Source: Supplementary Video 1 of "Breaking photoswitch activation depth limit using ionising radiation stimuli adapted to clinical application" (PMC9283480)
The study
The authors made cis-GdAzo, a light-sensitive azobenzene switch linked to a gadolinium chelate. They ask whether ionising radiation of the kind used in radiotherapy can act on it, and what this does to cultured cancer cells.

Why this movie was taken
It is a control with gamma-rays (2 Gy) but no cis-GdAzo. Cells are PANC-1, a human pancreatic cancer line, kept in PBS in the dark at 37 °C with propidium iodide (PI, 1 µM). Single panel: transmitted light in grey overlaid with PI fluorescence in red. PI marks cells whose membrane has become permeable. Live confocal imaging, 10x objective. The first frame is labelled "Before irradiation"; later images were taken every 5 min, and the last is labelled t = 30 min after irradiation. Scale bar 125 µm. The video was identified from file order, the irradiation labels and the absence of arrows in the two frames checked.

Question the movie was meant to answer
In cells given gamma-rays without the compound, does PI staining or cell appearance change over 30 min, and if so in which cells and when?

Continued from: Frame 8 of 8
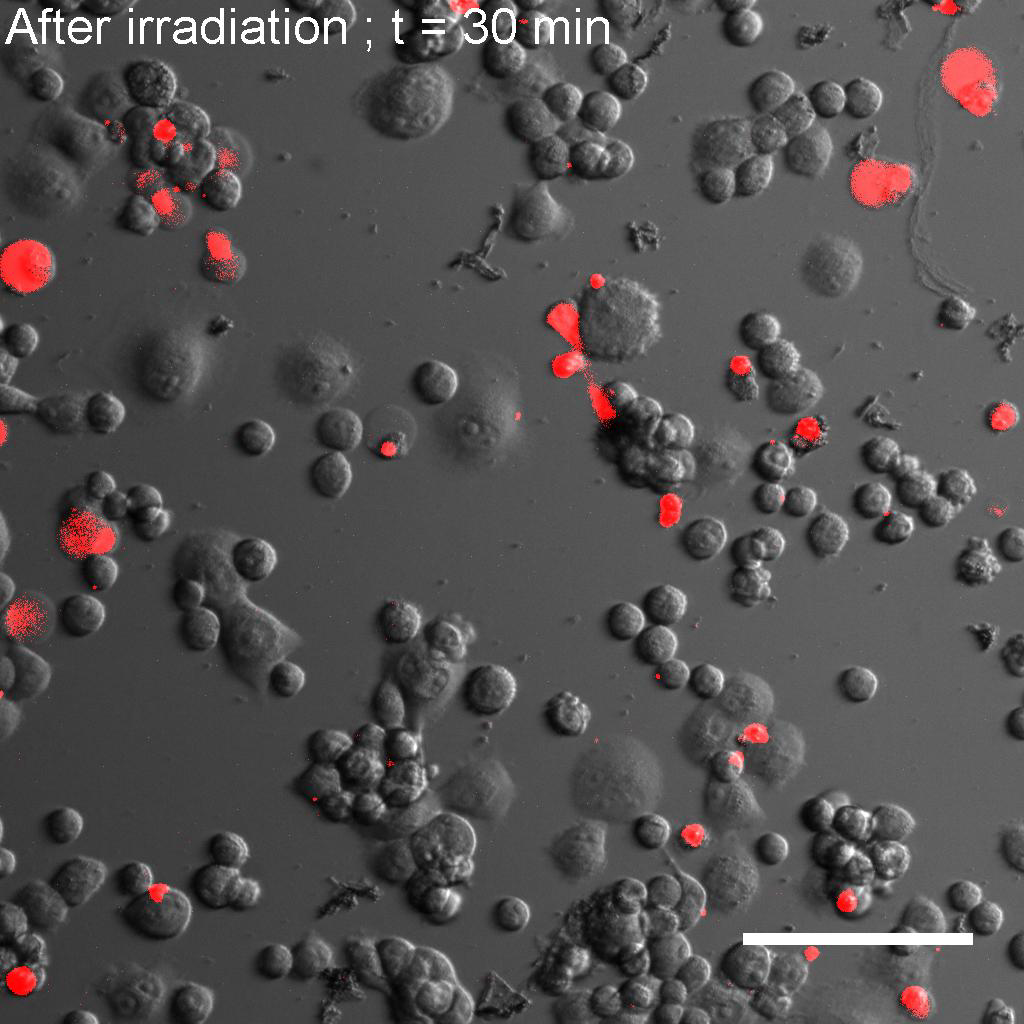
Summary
PANC-1 cells exclude PI as long as their plasma membrane is intact, while the actin cortex and adhesions set their shape. Before irradiation most cells were sealed, beside a baseline of dead, PI-positive bodies and at least one ballooned, nearly unstained cell. By 5 min the stained area had about doubled, but most new bodies lay in formerly empty medium, so they had probably died elsewhere and drifted in. From 5 to 30 min it rose by only about 16%, and the compact dead bodies, spread cells and nearly all solid round cells did not change. The rise came mainly from swollen, pale bodies that stayed nearly in place while they filled. Two at the upper-left clump, almost free of stain at 5 min, gained PI from 10 min, and a neighbouring clump cell followed from 20 min; a faint body at the left edge, a pale one below the clump and a balloon at upper right also filled.

The sealed cells kept remodelling. Blebs came and went cell by cell: two cells of a lobed cluster smoothed by 15 min, and a large round cell turned scalloped by 25 min. Two spread cells rounded up by 10 min, and one was broader again from 20 min. The cause is probably actomyosin tension and weak adhesion.

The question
The movie answers this for one field. PI-positive bodies increased by 5 min, mostly as apparent arrivals, and no general wave of staining followed. Staining did begin in about three bodies at the upper-left clump (frames 4 to 8), and bodies that were faint or partly stained filled further; these are probably late failures of a handful of mostly swollen cells. The gap before frame 2 hides when the arriving bodies died. Appearance changed through blebbing and rounding in scattered unstained cells, much of it reversible (frames 3 to 8). In the paper's Video 2 (compound, no irradiation by its caption) blebbing and ballooning followed by PI entry also occur, so neither needs gamma-rays, though the compound is present there. From 5 to 30 min stained area rose more in that field (about 71%) and in Video 3 with both (about 48%) than here. These are single fields, and no movie shows cells with neither treatment, so PBS, handling and radiation cannot be separated.

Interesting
1. Blebs form and retract without PI entry. This suggests that the cells keep ATP and a working cortex rather than dying. In other cells a bleb grows in 10–30 s and retracts in 1–2 min (PMC4632591), so images 5 min apart show which cells are blebbing, not single blebs. I am fairly confident of the reversibility, but not of the cause. Test: image actin faster, with and without irradiation, in PBS and in medium, adding a ROCK or myosin inhibitor.

2. Ballooning comes before PI filling. At the upper-left clump a clear swelling is unstained at 5 min, speckled at 10 min and densely cored by 30 min, with dye spreading outward. Water may enter through a membrane that is still too tight for visible PI, as in pulse-injured U937 cells that swell before they rupture (PMC3720895). Weak stain may be hidden by the display, and a focus shift could add to the rise, but compact dead bodies stayed constant. Moderate confidence. Test: z-stacks with a permeant DNA dye, labelled dextrans of several sizes and an osmotic protectant.

3. A long strand at upper right, running to near a small round cell, does not stain, whereas the strand beside the large round cell does. The first is therefore probably mucus, matrix or membrane, and the second probably DNA. Low confidence. Test: DNase, with lectin and membrane dyes.

